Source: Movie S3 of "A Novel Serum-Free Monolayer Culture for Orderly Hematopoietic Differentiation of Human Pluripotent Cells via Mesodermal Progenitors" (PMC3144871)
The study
The authors grow human embryonic stem (ES) and induced pluripotent stem (iPS) cells as a flat, serum-free culture without animal-derived stromal cells. They change the added growth factors in steps (BMP4 from day 0, VEGF and SCF from day 4, blood-cell cytokines from day 6) and follow what the cells become.

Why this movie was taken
It is a close-up time-lapse of hematopoietic (blood-lineage) cells together with the surrounding layers of non-hematopoietic cells that come from the same stem cells. The images are greyscale transmitted light, apparently phase contrast, with no fluorescent marker; one panel. Pictures were taken automatically every 8 min (Biostation IM). The cell line, cytokine mix, day of culture and scale are not stated for this movie. No clock or scale bar is visible in the two frames checked. The file repeats many frames, so frame number does not convert directly to time.

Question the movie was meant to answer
How do the hematopoietic cells behave over time, and how do they relate to the cell layers around them?

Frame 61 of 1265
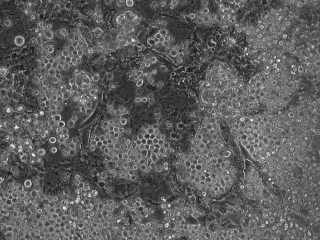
This culture holds two kinds of descendants of the same human stem cells: round, loosely attached cells, presumably hematopoietic, and flat adherent cells that form the layers around them. In this kind of differentiation, BMP4 pushes pluripotent cells toward mesoderm, VEGF and SCF support endothelial and early blood progenitors, and later cytokines expand the blood lineages. In other systems, blood cells bud from hemogenic endothelium, and stromal layers provide adhesion and signals such as SCF. The movie asks whether the round cells stay, multiply, move or leave, and whether the adherent layers contain or support them.

Blood production already appears well advanced here, since round cells vastly outnumber visible flat ones. Many are packed into rounded, sac-like compartments whose smooth edges are traced by thin, elongated cells, so the adherent tissue probably encloses or overlies them. Within these pockets, some cells press into dark polygons resembling the "cobblestone areas" that blood progenitors form beneath stroma in marrow cultures. Scattered refractile cells probably lie loose on top, though some could be mitotic or dying. Shape alone cannot assign lineage, and one still frame cannot show where the cells arose or whether the pockets are sealed.

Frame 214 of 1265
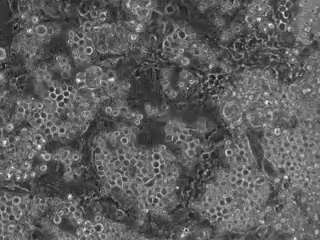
The two tissues are remodelling together: the adherent layer is stretching and shifting while the round cells stay confined but mobile within it. Landmarks on opposite sides of the central pocket move apart, and that pocket gradually enlarges downward, still bounded by thin elongated cells. Spreading or contraction in the adherent layer, crowding by round cells, or both could drive this; I cannot identify enough divisions to credit proliferation.

Inside the pockets, cells keep exchanging neighbours, so they are not fixed in a solid epithelium. A small cluster in the cleared area above appears to drift down and become continuous with the central pocket, while the small pocket beside its large neighbour loses its distinct outline. Boundaries therefore look deformable, probably changing as adherent cells move.

The dark polygons also form, fade and reappear elsewhere within pockets. That weakens my cobblestone comparison: they may reflect transient packing or cell height and focus rather than lasting niches.

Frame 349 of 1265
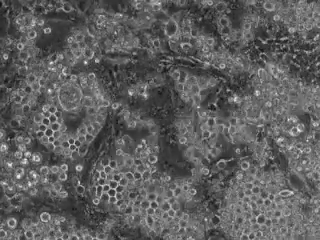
The adherent cells are organising into cords that partition the tissue, while the round cells redistribute around them. Elongated cells align into a bundle above the central clearing, and the band between the left and central pockets becomes denser and more fibrous. Tension between cells pulling on one another and on matrix could explain this alignment, though crowding pockets might also compress the strips between them.

The upper compartment holds only a handful of round cells for most of the interval, then fills from about frame 310, and by the current frame its cells are packed against one another. This probably reflects migration, within the layer or from another depth, since I cannot follow divisions that would account for it. The space beside the central pocket stays largely free of round cells and lengthens downward, so something, perhaps a spread adherent cell, keeps them out.

A large granular body, three to four round cells wide, stays at the top of the left pocket while the small cells around it shift, and a similar one sits near the upper compartment until about frame 310. They could be macrophages, megakaryocytes or fluid-filled cysts.

I earlier called the central pocket's downward shift enlargement; part of it is displacement, because this space extends behind the moving cells.

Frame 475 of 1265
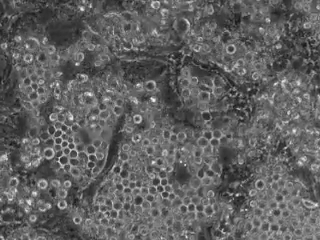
The round cells now take over ground that adherent tissue had kept clear. The long bare space beside the central pocket first splits in two, then its lower part narrows as round cells close in from both sides, leaving only a small gap. The pocket thus becomes continuous with the cells on the far side, forming one broad compartment. I suggested something keeps round cells out of that space; any exclusion was temporary, so perhaps an adherent cell there moved, thinned or was undercut. Inward migration probably fills it, with proliferation possible but not traceable here.

Other boundaries sharpen. The fibrous band between the left and central pockets condenses into a slim, smooth cord, fitting compression by the pockets, tension along its cells, or both. The upper compartment becomes ringed by elongated cells and separates from the central pocket. Meanwhile the refractile cells below the left pocket stay loose instead of packing into polygons, consistent with their lying unconfined on top.

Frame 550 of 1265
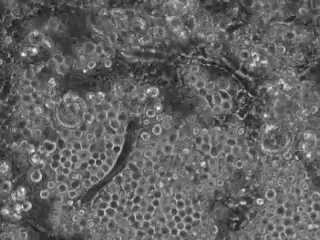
The partition between the left and central pockets now behaves as a lasting barrier, while bare ground within the pockets keeps opening and closing. Its cord stays smooth and continuous; round cells pack against both flanks, and I see none cross it. An elongated adherent cell or matrix-backed bundle under tension would explain that. By contrast, round cells fill the bare patch beside the cord in the left pocket, and the central pocket's last gap closes, briefly reopens, then closes again. My earlier picture of one-way takeover was too simple: these gaps probably reflect shifting cells and adherent cells beneath or above them.

The large granular body keeps its place at the top of the left pocket. Its outline is weak at the start, with a bright small core, and then sharpens into granular contents inside a clear rim; it remains three to four round cells wide. A similar body is visible beyond the central pocket by the end. They could be megakaryocytes, macrophages holding ingested material, or fluid-filled cysts; phase contrast cannot decide. Long residence among moving cells makes a passing mitotic cell unlikely.

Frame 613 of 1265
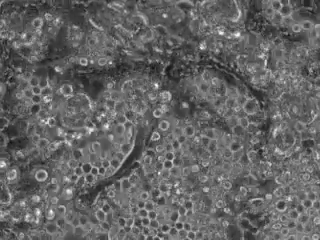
The left pocket is reorganising around its partition. Tightly packed polygonal cells, which reached well into the pocket, become concentrated along the lower part of the cord's left-pocket flank, while the middle repeatedly loses and partly regains them. Packing beside the cord persists even as cells shift, so I should qualify my description of the polygons as simply transient: this edge favours them, probably through confinement, adhesion or both. Small, bright bodies spread across the pocket between the large granular body and these cells. They could be loose blood cells or dying-cell fragments; shape cannot settle it. A second, fainter granular body lies just above the cord's upper tip.

The cord remains continuous, with no visible crossing, as expected of a firmly anchored adherent structure. On the far side of the central pocket, by contrast, the last dark, textured strip of adherent tissue widens and then shrinks back without ever closing completely, so this boundary gives and recovers rather than holding one position. The elongated cells arching over the upper compartment extend farther down its outer side, probably through spreading or realignment, enclosing it more fully.

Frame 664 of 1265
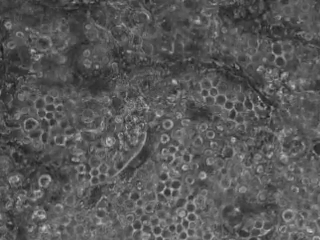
The upper compartment is becoming a second stable packing site. Its round cells, loosely arranged before, tighten into polygons against the arching elongated cells, first along the outer side and then across much of the space. As at the cord, cells press together where a firm adherent edge confines them, which strengthens the link between packing and boundaries. A bare patch opens on the compartment's inner side, then shrinks; another beyond the central pocket widens and is partly refilled by a small polygonal group, so these edges remain labile.

The cord still separates its pockets, and polygons persist on its left-pocket flank, with another group packing on the outer side of the left pocket. The large granular body keeps its place to the end, at times with single round cells pressed against its rim, so it is a long-lived resident of the pocket rather than a passing or dividing cell. Its outline becomes fainter in the last pictures, and a vesicle-filled mass becomes distinct beside the cord's upper end, just below where the second granular body had lain. That mass could be the second body spreading or degenerating, or a separate cell coming into view. The final loss of contrast is only the movie fading into its next scene.

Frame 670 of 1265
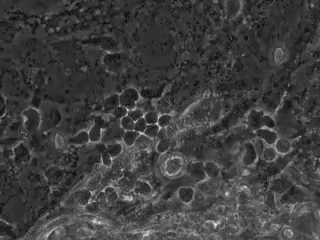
The movie has cut to another field, apparently at higher magnification, so the pockets and cord did not dissolve; their history ends here, and whether this is the same culture or day is unknown.

In this field, blood-like cells are sparser and adherent tissue dominates. A cluster of roughly a dozen dark cells presses into polygons with bright shared borders, while cells around it are bean-shaped, lobed or drawn out. Such flattened, phase-dark cells probably lie beneath or between adherent cells; in marrow cultures, progenitors under stroma look similar, which makes the cobblestone comparison more plausible again, though not proven. The lobed outlines suggest deformable cells squeezing through tight spaces, but I cannot yet confirm migration. Fibrous adherent strands run past the cluster, and a few haloed cells probably sit on top. A large, thick-rimmed round body beside the cluster could be a megakaryocyte, macrophage, mitotic cell or vacuole.

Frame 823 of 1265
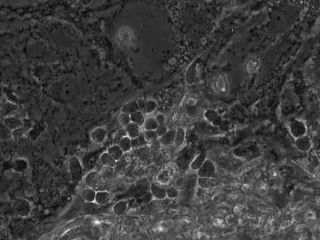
The dark cells are holding together as a group while its members keep moving, so the cobblestone-like patch is a place that retains mobile cells rather than a fixed block of tissue. Early on, some stretch into a chain reaching out from the patch over the flat tissue. Later the outliers are rounder, and by now most cells lie inside a smooth oblique margin, probably the edge of an adherent cell or strand. These shape changes and shifting positions support my earlier suggestion of active, squeezing migration.

The patch also spreads into a longer band beside the granular adherent tissue and holds more distinct cells than before. Incoming cells, division or better visibility could each explain this; I cannot trace a division.

Not every blood-like cell roams. One large dark cell beside the thick-rimmed body keeps its place from about frame 700, changing from lobed to round while smaller cells come and go against it. The thick-rimmed body also stays anchored. Its even double rim becomes irregular, and from about frame 763 a smaller bright-rimmed compartment comes and goes inside it beside granular material. That makes mitosis unlikely and suits a macrophage or vacuolated cell, though a megakaryocyte or degenerating cell remains possible. The haloed cells change place far more, as expected of loosely attached cells on top.

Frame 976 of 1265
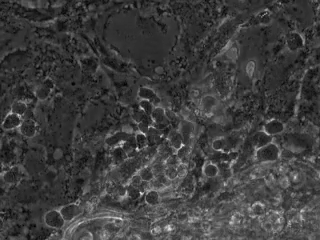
The patch still retains mobile cells, but its edges are loosening. Its dark cells first tighten into a compact group, then spread into an oblique band, with a second cluster on the other side of a granular tongue of adherent tissue. By now the main group is looser and more irregular. Small groups also press together well away from it, to either side, so contact between these cells, and not only a firm edge, probably promotes polygonal packing.

Blood-like cells very likely also divide here. The large dark cell that had stayed beside the thick-rimmed body draws in its irregular edge, becomes a round, bright-ringed sphere (892–904), and by the next picture two smaller, equal-looking cells occupy its place, with a third dark cell pressed below them. Rounding followed by an abrupt split fits mitosis; a cell sliding in at another depth cannot be fully excluded. The cells then darken and string into a chain along the granular tongue, so the second cluster may contain its progeny, although I cannot follow each one.

Within the granular zone, faint cell outlines appear, fade and reappear beside sharply outlined neighbours, suggesting blood-like cells at different depths. The thick-rimmed body opens into a crescent, flattens and fades from view. That stepwise loss favours collapse, degeneration or spreading over a simple focus change; burial remains possible. Its earlier anchorage was therefore temporary.

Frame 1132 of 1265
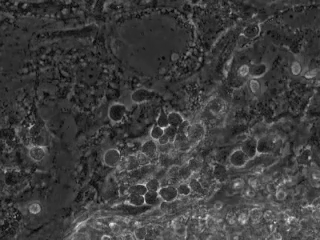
The adherent tissue keeps gathering blood-like cells at the same sites even as the cells there rearrange. The main group, which I described as loosening, first tightens into neat rows of polygons, becomes angular and stretched, and ends as a smaller cluster; loosening is therefore a reversible phase. At the lower fibrous border, the few dark cells become scarce midway, then a new group gathers and extends into a row along that edge. Cells probably crawl there or rise from beneath the granular tissue between the sites, where faint outlines persist, although I cannot follow one across. Local adhesion or confinement, and perhaps a secreted attractant, could favour these sites.

Elsewhere, the left-hand group disperses, leaving a granular, haloed cell. Bright, haloed cells remain on the flat tissue beyond the main patch throughout, changing in number, position and sharpness, so a loosely attached population persists on top rather than newly arriving. The broad, smooth area above the patch stays free of blood-like cells, although a dark round cell settles just outside its margin, so retention is selective. I see no division I can trace in this interval.

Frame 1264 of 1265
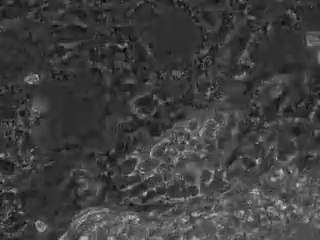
The adherent tissue remains a stable host for a shifting population of blood-like cells. The main group, which had ended as a smaller cluster, spreads again into an oblique row along the patch's upper margin, while another group persists at the lower fibrous border. Faint cell outlines increasingly fill the granular tissue between them, so the two sites are probably parts of one continuous space beneath or within the adherent layer rather than separate niches.

Exchange at the edges is quick. The small group beyond the patch grows into a chain of about seven touching cells, then soon shrinks to two or three beside a larger granular cell. On the opposite side, bean-shaped and elongated cells appear on the flat tissue, probably crawling. Such rapid gain and loss favours migration over proliferation, although depth changes may contribute, and I cannot trace a division. The broad smooth area stays essentially unoccupied.

In the final frame, compression erases most outlines, so their loss is not evidence of cell death or departure.

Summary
Two kinds of stem-cell descendants, round presumably hematopoietic cells and flat adherent cells, share a deformable, layered tissue. The adherent cells form edges and compartments; the round cells move within and around them. Times are frame numbers. Each picture is held for about four file frames, so if every 8-min picture was kept, one frame is about 2 min and each field lasts roughly 20 h; the source does not confirm this.

In the first field (61–664), thin elongated cells bounded crowded pockets while round cells exchanged neighbours. The central pocket shifted and enlarged (by 214), then merged across once-bare ground (by 475). The adherent band between left and central pockets condensed into a smooth cord that still separated them at the end. Polygonal groups formed and dissolved, but persisted beside the cord and later beneath the arching cells of the upper compartment (613–664). A large granular body stayed in the left pocket from 214 to the end of this field.

The movie then faded to a second, apparently more magnified field (670–1264). There, dark, deformable cells gathered, spread and regrouped in one patch and along a fibrous border, probably beneath or within adherent tissue, while a broad smooth area stayed nearly empty. One blood-like cell there rounded up and very likely divided (892–907).

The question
The movie answers partly. It clearly shows that the blood-like cells are mobile, exchange neighbours and repeatedly pack into polygons, and that the adherent layers confine them at some edges while other boundaries open and close. Frames 61, 475 and 661 show the pockets and cord; frames 823, 976, 1132 and 1258 show changing groups at recurring sites.

Cobblestone-like packing beneath stroma is plausible, especially at 823, but depth is inferred; in stromal cultures the term means phase-dark groups of at least five cells beneath the layer (PMC2570655). Without markers, the movie cannot establish lineage, where the cells arose, or whether the adherent layers nourish them. One probable division shows that some cells may proliferate in place, but gives no rate, and most gains and losses at the sites look like movement. Contact and confinement do not prove support.

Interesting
First, packing favours firm adherent edges, yet small groups also pack away from them (976). Confinement and cell–cell adhesion may both contribute. I am moderately confident of the association, not the cause. Micropatterned barriers, integrin or cadherin blocking, and confocal imaging with CD43/CD45 and stromal markers could test it.

Second, dark blood-like cells return to certain sites but avoid the smooth area (823–1264), although a loosely attached, haloed cell lies over it or at its edge until about 898. Local adhesion, accessible space beneath the layer or an attractant such as CXCL12 could explain this. I am fairly confident of the pattern within this one field; the mechanism is a guess. Sparse labelling with three-dimensional tracking, plus CXCR4 inhibition, would help.

Third, two neighbours in the second field stayed anchored among moving cells and then had different fates. A thick-rimmed body developed an inner bright ring (763–820), opened into a crescent and disappeared (by 976); it could be a macrophage, megakaryocyte, vacuole or degenerating cell. The dark cell beside it held its place from about 700, rounded up and was replaced by two smaller cells (907). I am confident of both changes, fairly confident that the second is mitosis, and unsure of the body's identity or any link between them. A live chromatin dye would test the division; CD14 or CD41 labelling with a death reporter would identify the body.

